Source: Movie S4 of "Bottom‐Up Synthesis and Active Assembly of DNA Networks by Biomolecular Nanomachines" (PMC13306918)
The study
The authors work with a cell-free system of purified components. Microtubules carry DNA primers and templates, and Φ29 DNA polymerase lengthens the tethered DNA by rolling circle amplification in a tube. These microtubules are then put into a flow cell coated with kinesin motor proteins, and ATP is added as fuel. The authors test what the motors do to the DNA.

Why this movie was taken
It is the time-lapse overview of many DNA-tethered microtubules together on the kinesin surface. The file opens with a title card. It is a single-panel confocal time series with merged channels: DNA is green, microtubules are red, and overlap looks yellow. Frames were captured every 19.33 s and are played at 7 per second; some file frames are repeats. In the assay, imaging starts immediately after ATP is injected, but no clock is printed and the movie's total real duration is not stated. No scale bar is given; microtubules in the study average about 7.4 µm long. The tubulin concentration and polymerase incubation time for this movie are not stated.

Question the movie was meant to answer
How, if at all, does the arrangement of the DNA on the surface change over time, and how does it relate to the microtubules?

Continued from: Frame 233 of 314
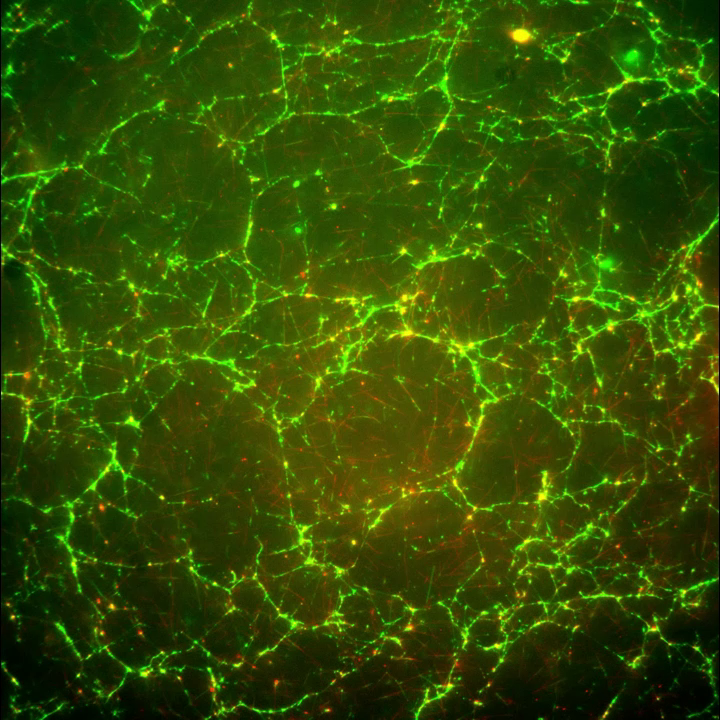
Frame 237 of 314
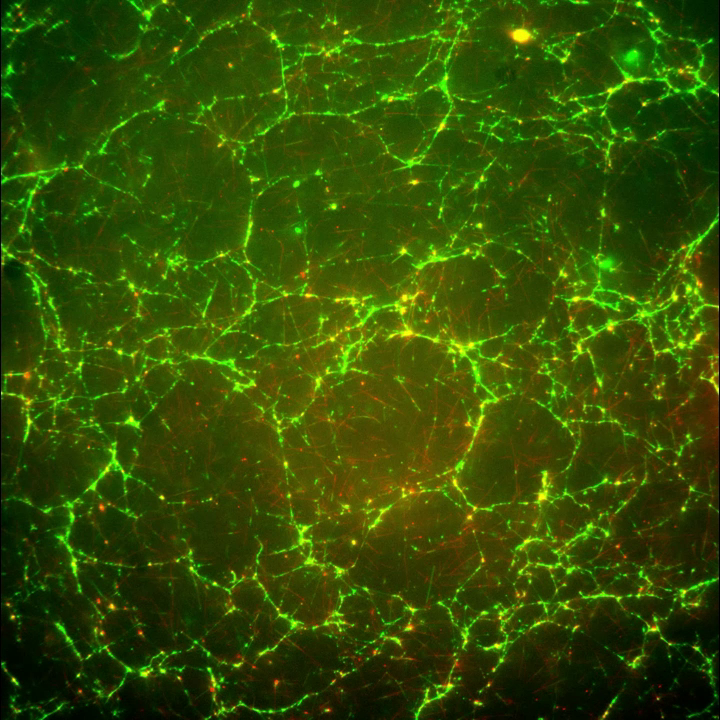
The system shows no new activity: the DNA junctions, beaded side bridges and even the fine microtubules in the openings hold exactly the same positions, so this is the previous capture repeated. It gives no evidence that kinesin has slowed or that the web has stabilised.

The held capture does show that the web is uneven in scale. Near the centre, DNA branches almost surround an opening roughly 55 by 45 µm, several microtubule lengths across, where many filaments carry little visible DNA. Toward the lower right, the meshes are often only 10 to 20 µm wide and more short, beaded strands remain. The wide opening is probably where DNA has been more fully swept or pulled into its rim, and the finer region where gathering is less advanced. Local differences in DNA loading, or in how firmly junctions stick to the surface, could produce the same pattern.

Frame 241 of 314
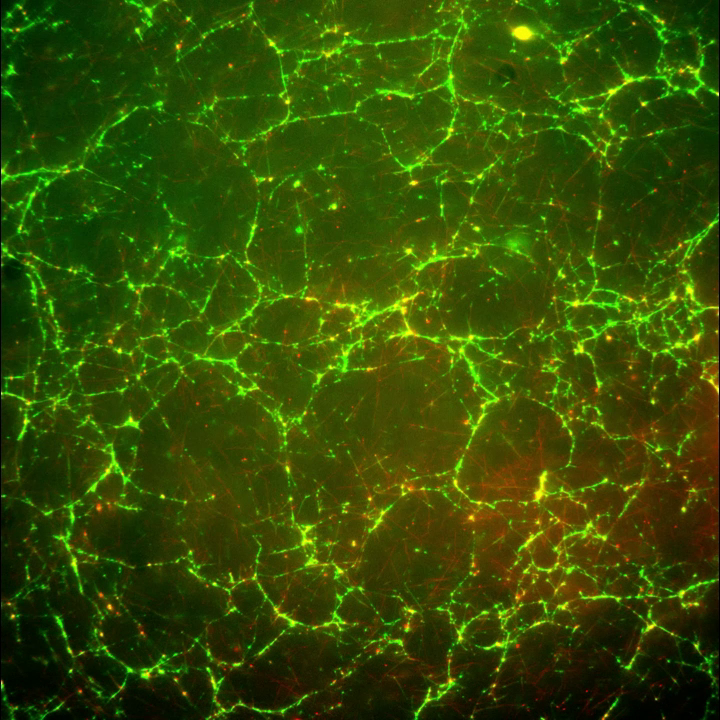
The DNA web is strengthening some connections while releasing others, all in one capture step of about 19 s that the file then holds. A strand from the main junction right of centre, which had pointed up and away, now runs sideways and nearly reaches the dense cluster at right, so a filament probably swung or dragged it across. Left of the large opening, separate spots have become a continuous rim.

The recent side bridge to the large loop has let go: its near end is curled beside the arc, which has itself bent into a hook. Curling would fit a flexible strand recoiling once tension is lost. The descending bridge at right, which I described as fading, is instead more continuous at its lower end, so thinning doesn't reliably foretell loss.

Microtubules stand out near the loop's lower edge, but haze has drifted there too, so this need not be recruitment.

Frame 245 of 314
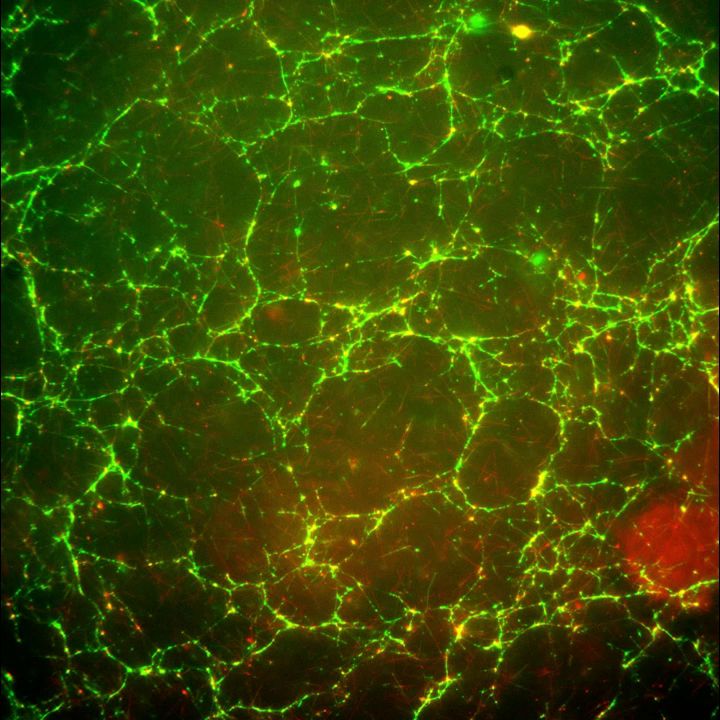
The DNA web is rerouting its connections, again within one capture step of about 19 s that the file then holds. Right of centre, the arc that had bent into a hook now runs smoothly into the bright cluster, crossing a gap of roughly 8 µm and closing a loop about 30 µm across. A gliding filament probably caught the free end and drew it in, so the hook was slack that could be taken up again, not a lasting release. The detached side bridge nearby stays curled.

Below the large central opening, a new beaded strand of about 18 µm joins the lower cluster to the strand at its right, while the upright strand that had held that cluster from above has broken into scattered spots. Loss of that opposing pull may have helped the new link form, but the order is unresolved.

A broad, blurred microtubule-rich patch appears at lower right. DNA branches remain sharp around it, so it is probably an aggregate drifting above the surface.

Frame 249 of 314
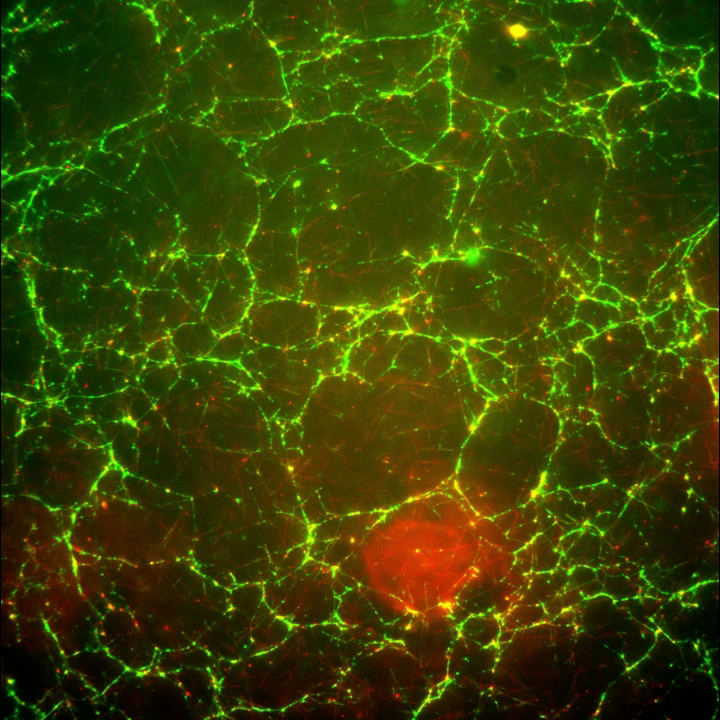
The DNA web is taking up slack and remaking lost links, again within one capture step of about 19 s that the file then holds. In the upper centre, a strand that had hung in a U-shape now runs almost straight down to its junction, as expected if filaments attached to that junction pulled it taut. The upright strand feeding the lower cluster, which had broken into spots, is nearly continuous again, while the beaded strand to the cluster's right persists and reaches the loop's left junction. Both links now coexist, which weakens my suggestion that losing one pull helped the other form. The loop's lower rim has thinned and become more angular, probably from uneven pulling.

A similar blurred microtubule-rich patch now lies about 70 µm from the earlier one. If it is the same object, more than 3 µm/s is too fast for typical kinesin gliding, so drift above the surface remains likeliest. Its haze may exaggerate microtubule overlap with the DNA there.

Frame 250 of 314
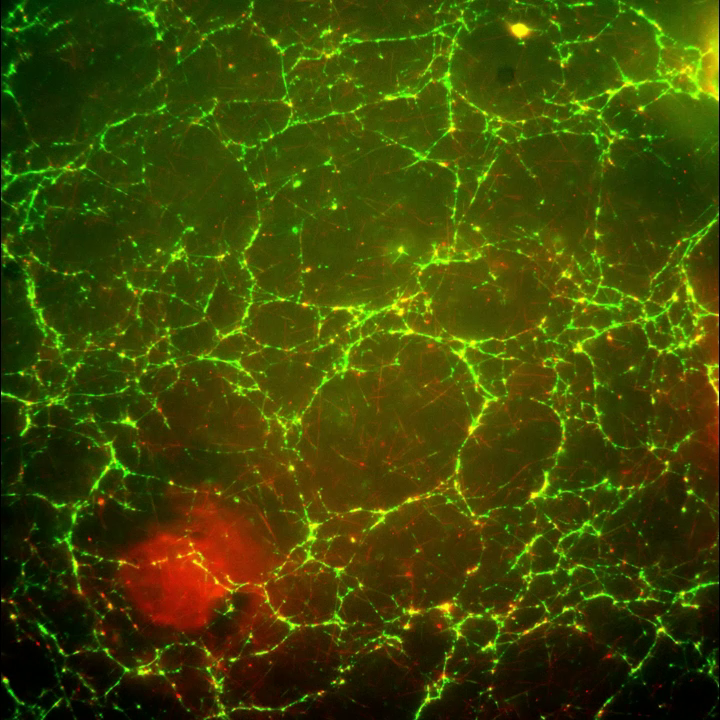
The DNA web is rerouting load along a new path while its main junctions hold, again within one capture step of about 19 s. In the upper centre, two pieces separated by roughly 9 µm have joined into a nearly straight strand about 45 µm long that reaches the vertical branch, while the neighbouring descending link has thinned into spots. Gliding filaments probably delivered DNA to the gap and pulled out slack. The strand running from the lower cluster to the left also became denser, but the upper rim of the loop at right lost continuity, so links are still exchanged.

The blurred microtubule-rich patch now lies about 68 µm away, again too far for typical kinesin gliding. The DNA strand it now covers gained apparent microtubule overlap only as haze arrived, confirming that warning. A bright node at the patch's former edge keeps strong overlap without it, so microtubules are probably truly held there.

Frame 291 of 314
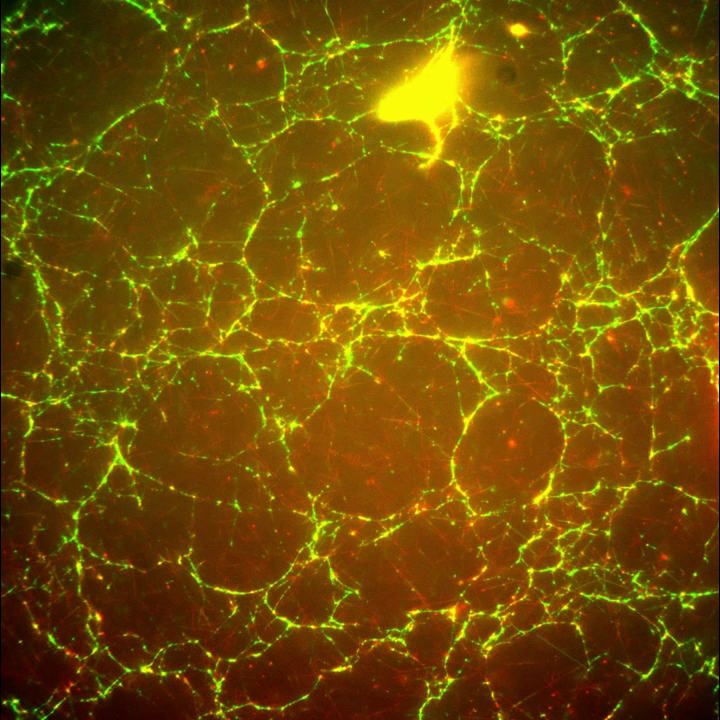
Over roughly three minutes the DNA web keeps about the same overall mesh size and strand area while still exchanging links, so it is probably near a steady state in which links form about as fast as they are lost. Its main junctions hold. Toward the lower left, broken pieces consolidate into a smooth arc that then persists, and the roughly 30 µm loop right of centre regains a continuous upper rim. The large central opening, however, loses most of its left rim and its upright link to the lower cluster, so neighbouring openings merge. Free microtubules still change position, so kinesin probably keeps adding and breaking connections.

A large aggregate rich in DNA and microtubules enters from the right edge, covers about 40 µm in one capture step, and reaches the vertical branch in the upper centre. It then stays there, in focus, with arms drawn out along the strands. More than 2 µm/s is faster than typical gliding, so it probably drifted in and then snagged; material I treated as separate from the web can be captured by it.

The general rise in microtubule haze makes the strands look more overlapped. With that haze subtracted, microtubule signal on them barely increases, so the change in appearance is not evidence of recruitment.

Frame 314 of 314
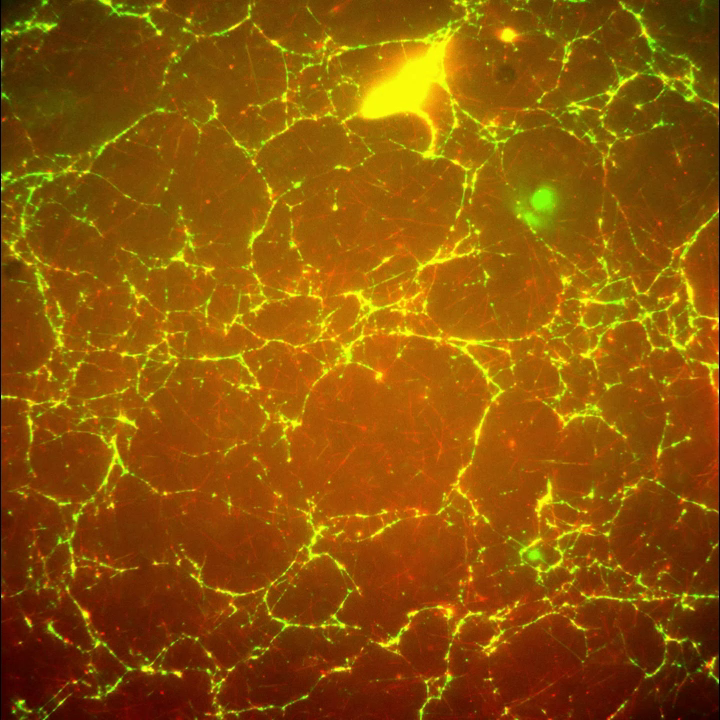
The DNA web keeps its main framework but is still breaking and remaking large links over these last five capture steps, about 97 s; the closing frames repeat one capture. The left side of the loop right of centre straightens first. The right side parts only in the last step, leaving a gap of roughly 17 µm between a scalloped upper strand and a compact remnant. This fits release of tension, though whether the DNA slipped or snapped is unclear. A DNA clump moving through the finer mesh just below in the last captures may have pulled on it. Left of the central opening, a smooth arc reaches the neighbouring cluster, remaking rim I had reported lost.

The captured aggregate moves about 5 µm and bends its lower arm, as expected for deformable material pulled through attached strands. Another DNA-rich clump, with little microtubule signal, moves in from the right at about 0.4 to 0.9 µm/s, compatible with kinesin transport, but its blur leaves drift possible.

Microtubules in the openings still rearrange, so gliding probably continues: by the end, DNA first carried on separate filaments forms a field-wide, dynamic web.

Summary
Surface-bound kinesins spend ATP to push microtubules carrying long, flexible DNA made by Φ29 polymerase. Times are estimated from the first capture, frame 182. At first, DNA lies mostly along separate, randomly oriented filaments, with a few DNA-rich lines already present. Branches appear within one capture step, and by about 80 s several strands of 30 to 60 µm meet at nodes. Snagging between passing filaments, followed by pulling, is the likely route.

From about 1.5 to 5 min, spots fill into continuous strands and loops close. Branches straighten, slacken, part and rejoin between captures, while most main junctions hold. Strand area grows roughly fourfold from the first capture, then levels off near 4.5 min. Between about 5 and 8 min overall mesh size barely changes while links are still exchanged, and a large DNA- and microtubule-rich aggregate drifts in and lodges among strands. By about 9.7 min the web spans the field and still remodels. Microtubules in the openings keep rearranging throughout, consistent with continued gliding. Held frames are repeated captures, so they do not indicate pauses.

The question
DNA changes from cargo on individual filaments to a branched, field-wide web (frames 182 and 202), which then consolidates and reaches a plateau with continuing turnover (203 to 314). Many microtubules lie across DNA-poor openings with little DNA, which suggests stripping. Many others become part of the web: with haze subtracted, the share of bright microtubule signal lying on DNA strands rises from about 17% to nearly 60% within 4 min, before the late haze. Drifting DNA clumps mostly lack this signal, so it is not channel leakage. The later yellowing is mostly haze.

The movie answers how the arrangement changes clearly, but its relation to microtubules only partly. It lacks ATP-free and motor-free controls, resolves few individual gliding filaments, and cannot separate DNA stretching from filaments aligning. In-focus DNA signal also rises about 2.5-fold as the haze dims, so DNA landing from solution, or a focus change, may add to the web; a companion movie shows such a landing. Motor-driven entanglement is therefore an inference.

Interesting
First, main junctions persist while links between them turn over within about 20 s. Nodes may be surface-anchored or balanced by opposing pulls. Persistence is clear; the cause is not. Cutting single strands with a laser would test it: anchored nodes should stay put, balanced ones recoil.

Second, mesh size varies from place to place but hardly changes on average after about 4 min: around frame 237 a central opening is about 55 by 45 µm, while meshes at lower right are often 10 to 20 µm. Local DNA loading or anchoring could set the scale. I am confident of the difference and the plateau, less so of the cause. Varying polymerase time, filament density and kinesin density, then measuring mesh size, would test this.

Third, the captured aggregate stays among the strands, grows drawn-out arms, and shifts about 5 µm late on. The web may trap and deform large material. Capture is fairly convincing, active pulling less so. Adding DNA-coated and bare beads, with and without ATP, could separate adhesion from motor-driven force.

